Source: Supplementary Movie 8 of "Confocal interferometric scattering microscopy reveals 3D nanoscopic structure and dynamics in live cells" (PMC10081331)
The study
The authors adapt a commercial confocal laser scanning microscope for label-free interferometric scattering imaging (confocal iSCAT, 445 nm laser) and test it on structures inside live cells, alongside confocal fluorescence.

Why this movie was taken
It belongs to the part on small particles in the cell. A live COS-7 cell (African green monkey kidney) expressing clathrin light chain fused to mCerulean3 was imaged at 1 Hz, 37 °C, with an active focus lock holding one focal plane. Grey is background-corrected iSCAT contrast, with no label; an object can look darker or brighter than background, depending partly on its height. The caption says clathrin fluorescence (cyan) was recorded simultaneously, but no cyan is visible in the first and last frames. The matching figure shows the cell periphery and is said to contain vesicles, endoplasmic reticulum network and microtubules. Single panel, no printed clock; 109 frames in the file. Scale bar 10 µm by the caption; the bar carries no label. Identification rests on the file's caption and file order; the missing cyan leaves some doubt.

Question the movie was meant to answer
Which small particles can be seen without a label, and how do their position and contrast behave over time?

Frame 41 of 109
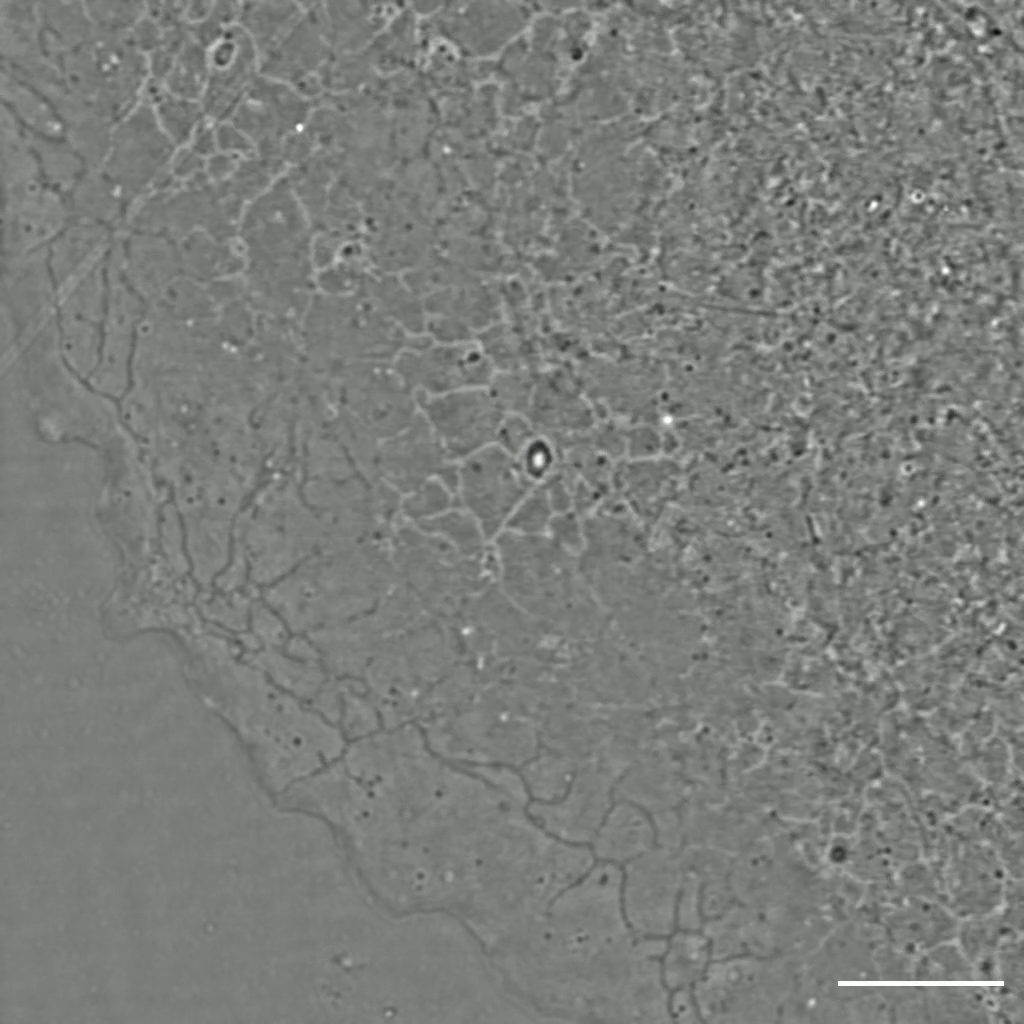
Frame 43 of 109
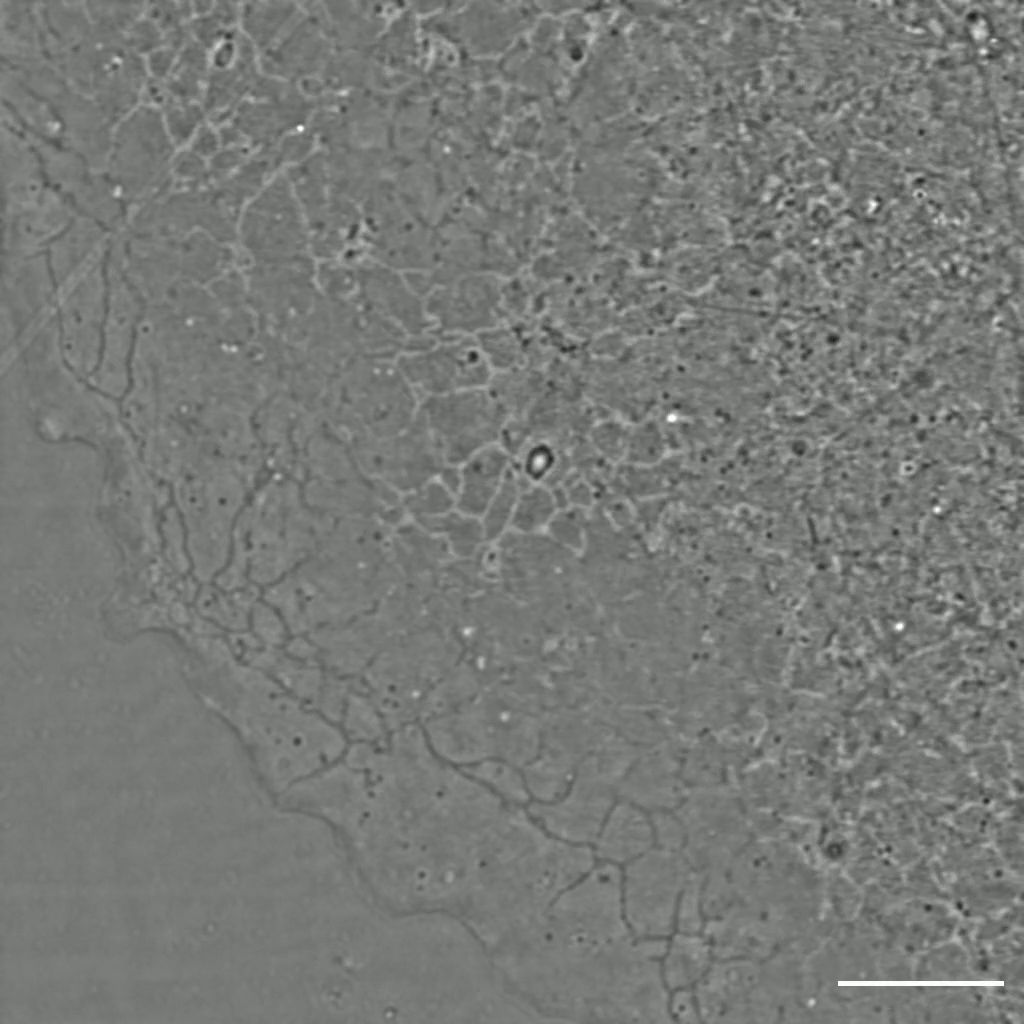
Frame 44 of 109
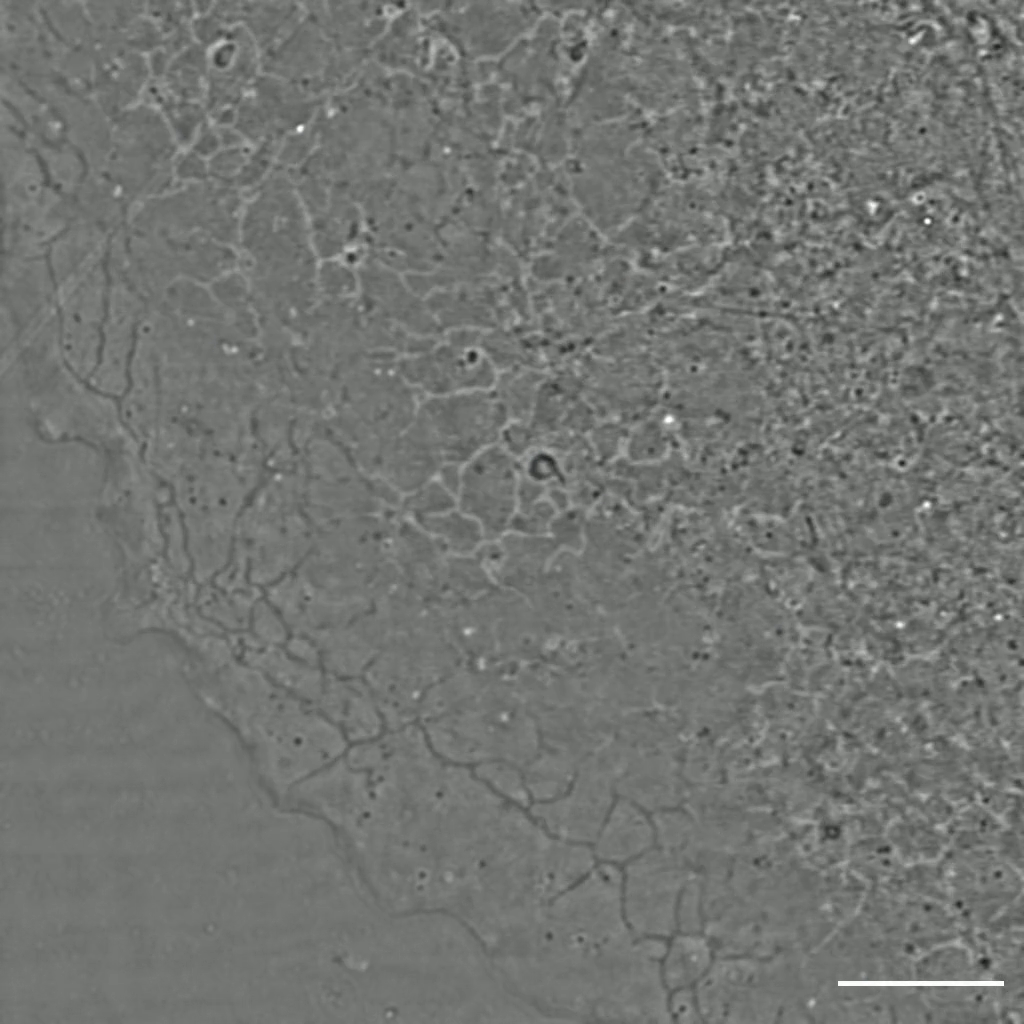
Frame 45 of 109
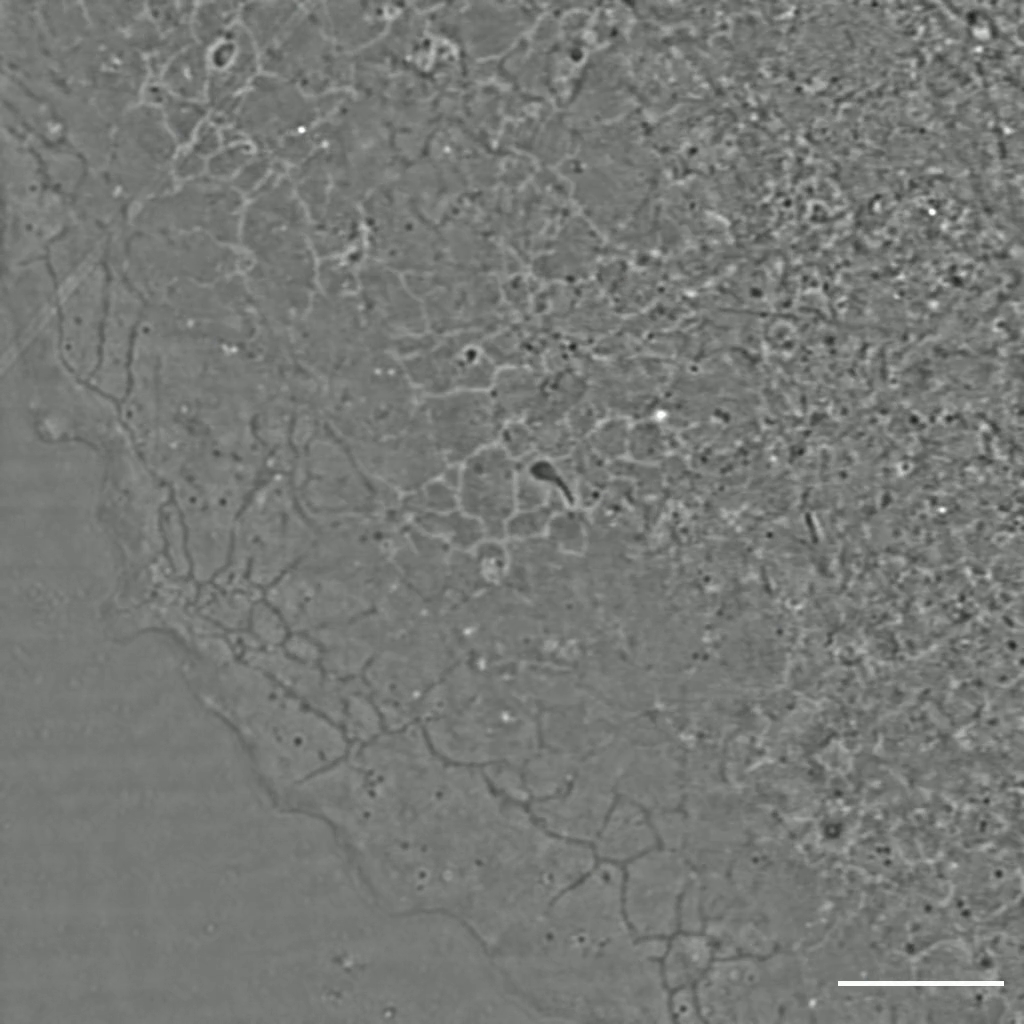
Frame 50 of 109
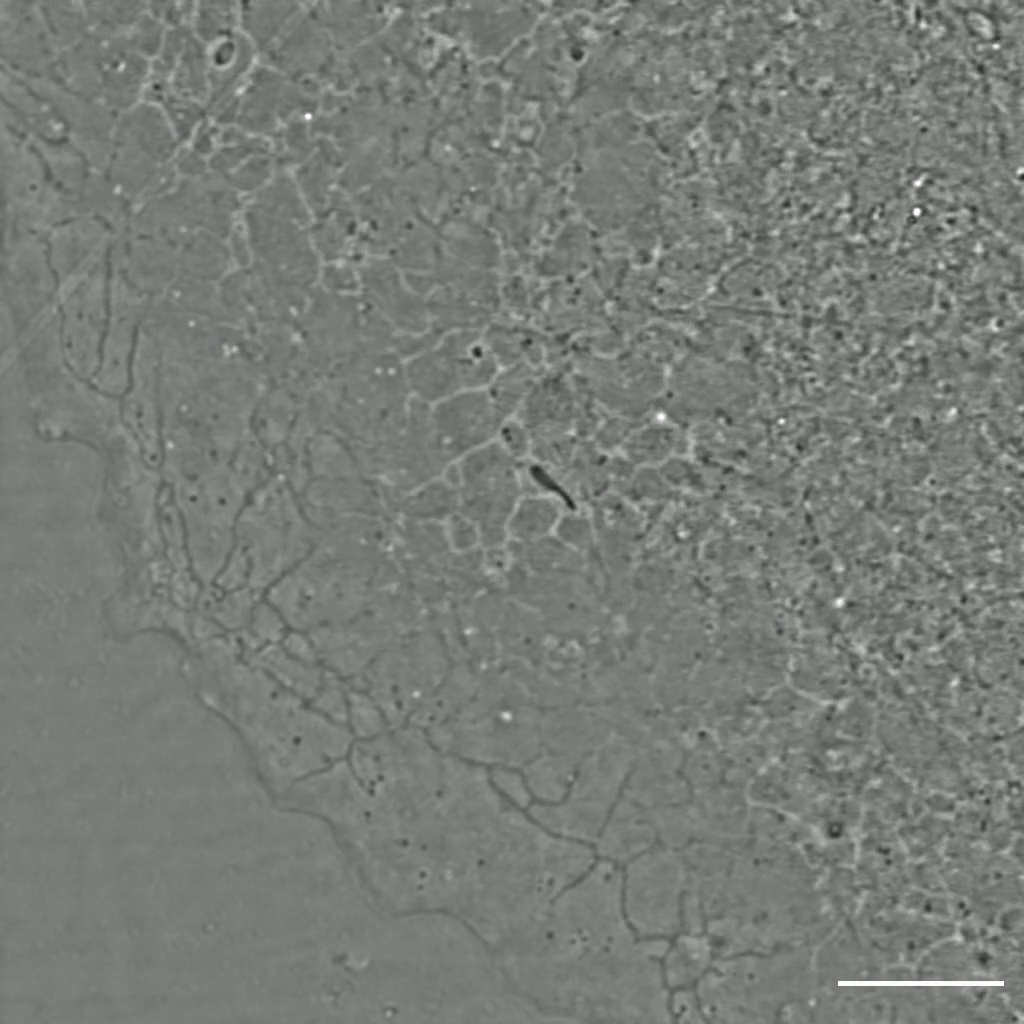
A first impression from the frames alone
One organelle goes from ring to tadpole to rod within seconds, briefly reopens, then bends into a comma. The frames show a dark ring with a bright core (38-43), a ring with a stalk (44), a tadpole (45), a slim rod about 3.5 µm long (by 50), a broader body with a pale centre (81), a slim rod again (84), then a headed and finally comma-shaped body (99-109). Its projected area was nearly constant while the head narrowed. In uncoupled cells, mitochondrial tubule-ring conversion takes up to minutes (PMC5762872), so osmotic swelling in reverse is a poor fit. Inference: a curled flexible mitochondrion springing open, or a flat or ringed organelle rolling edge-on. The brief pale centre at 80-81 favours rolling, while the stalk at 44-45 and the late bending favour a flexible uncurling body. Unlabelled interferometric contrast rarely catches this at 1 s resolution.

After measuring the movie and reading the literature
Ring-shaped organelle grows a tail, becomes a rod
In one unlabelled monkey kidney cell, a rounded organelle, possibly a mitochondrion, put out a thin tail and became a slim rod within a few seconds, and a smaller neighbour also went from ring to tube about 45 seconds later.

What the organelle is, and what moves it, cannot be tested here: there is no mitochondrial label, z-stack or motor block. What is seen is the shape change, in two organelles of one cell.

In Supplementary Movie 8 a solitary body sits in the bright ER mesh of a COS-7 cell. It begins as a dark oval ring with a pale core. The first eleven frames are one still image, so live data start at frame 12. The reader's sequence is real. Over frames 36-43 the body is a stable ring, 2.12 x 1.49 µm by the movie's bar. At frame 44 a short tail leaves its lower right side; at 45 it is a tadpole with a filled head; by 46 it is 3.95 x 0.83 µm, and it stays a rod to frame 79. At 80-81 it shortens and widens at equal area, then slims and later bends. Area was not constant at the main step: it fell about 18% while total darkness rose about 36%.

Frame 44 is also darker overall, so I tested for a focus or display jump. The darkening is uniform, frame 14 dips alike without a comparable change, and distant structures correlate normally, while only the organelle's neighbourhood changes strongly.

The reader missed two things. The ring had already narrowed to a keyhole and re-rounded at frames 16-36. And a second, smaller ring becomes a dark oval by 87, shows a tail at 90 and is a tube by 95. There the narrowing came before the tail, so tail-first order holds in only one of two.

My best guess, a little under even odds, is a globular mitochondrion drawn out into a tube. The filled head speaks against simple uncurling, although ring and rod have similar rough lengths. A thin tail, shortening and bending speak against a rigid disc rolling. The pale core is not proof of a hole, because contrast reverses with about 110 nm of height. COS-7 mitochondria spontaneously form body-and-tail shapes, and ring-looking mitochondria are often indented spheroids. The complete conversion into a rod is what remains less usual. An endosomal compartment remains possible.

The paper prints this ring in Fig. 5a-c but does not follow it; keyword searches of text and supplements found no mention of it. The figure and movie bars disagree about twofold, so lengths are provisional. None of five other movies shows a clear repeat in sampled frames, though Movie 3 has a blob becoming C-shaped. I judge this a new case of known shape plasticity, of modest interest.

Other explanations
(1) Curled or ring mitochondrion springing open (about 20%). For: lasso look at frame 44; rough skeleton length of the ring (3.4-3.7 µm, diagonal steps undercounted) is close to the rod length; late bending. Against: no gap in the ring is seen; at 45 the head is filled, not a hook; the second organelle passes through a filled oval. A gap opening and closing between 1 s frames cannot be excluded.
(2) Flat disc or vase rolling edge-on (about 17%). For: outline is smaller and darker when slim; wide pale centre at 80-81; the second body slims before any tail. Against: a rigid disc would not shorten by a fifth as it widens, grow a tail thinner than its head, or bend into a comma; a soft one might.
(3) Endolysosome or macropinosome tubulating and emptying (about 13%). For: round body plus tail is common in endosomes; a bright-core ring resembles a vacuole. Against: the whole body becomes an even rod and partly re-widens, with no residual vesicle.
(4) Two crossing organelles, or focus or display change (about 3%). Against: continuous outline through 43-50 at 1 s; only local correlation drops.

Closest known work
NEAREST: PMC10998583 (opened): COS-7 cells with an outer-membrane label show frequent spontaneous mitochondrial tubulation, a round body with a thin tail, sometimes retrieved; pulling by recruited kinesin reproduces it. Same: cell line, spontaneous event, body-tail shape. Differs: there the body becomes rounder, or the tail breaks or retracts. Left as new: the whole body becoming a rod, without a label, in two organelles of unproven identity.
PMC7478960 (opened): KIF5B-driven dynamic tubulation in COS-7; at ER contacts the diameter drops quickly and a thin tubule extends. Differs: labelled; no ring-to-rod conversion in the passages read.
PMC5762872 (opened): after uncoupler, tubes shorten into globular, ring-looking bodies within minutes, most of them indented rather than true rings. Differs: opposite direction, drug, slower.
PMC13627768 (opened): review of rapid, reversible pearling. Differs: periodic beads on a tube, not one body.
PMC13194982 (opened): commentary stating that mitochondria are resolved in unlabelled COS-7 by a related method; no shape event in passages read.
PMC6013701 (not opened, listing only): rod mitochondria retract during retrograde transport.

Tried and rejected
Focus or illumination jump at frame 44: rejected. First segmentation, dark pixels only, lost part of the ring and the track after frame 80; replaced by a filled outline. Constant area across the ring-to-rod step: not upheld (-18%). A shared tail-first order in both organelles: not upheld, 1 of 2. Matching Movie 9 to Movie 8 to settle the scale: one attempt gave no output, the second no convincing match (best 0.52, several scales). Spot widths were too mixed to fix pixel size.

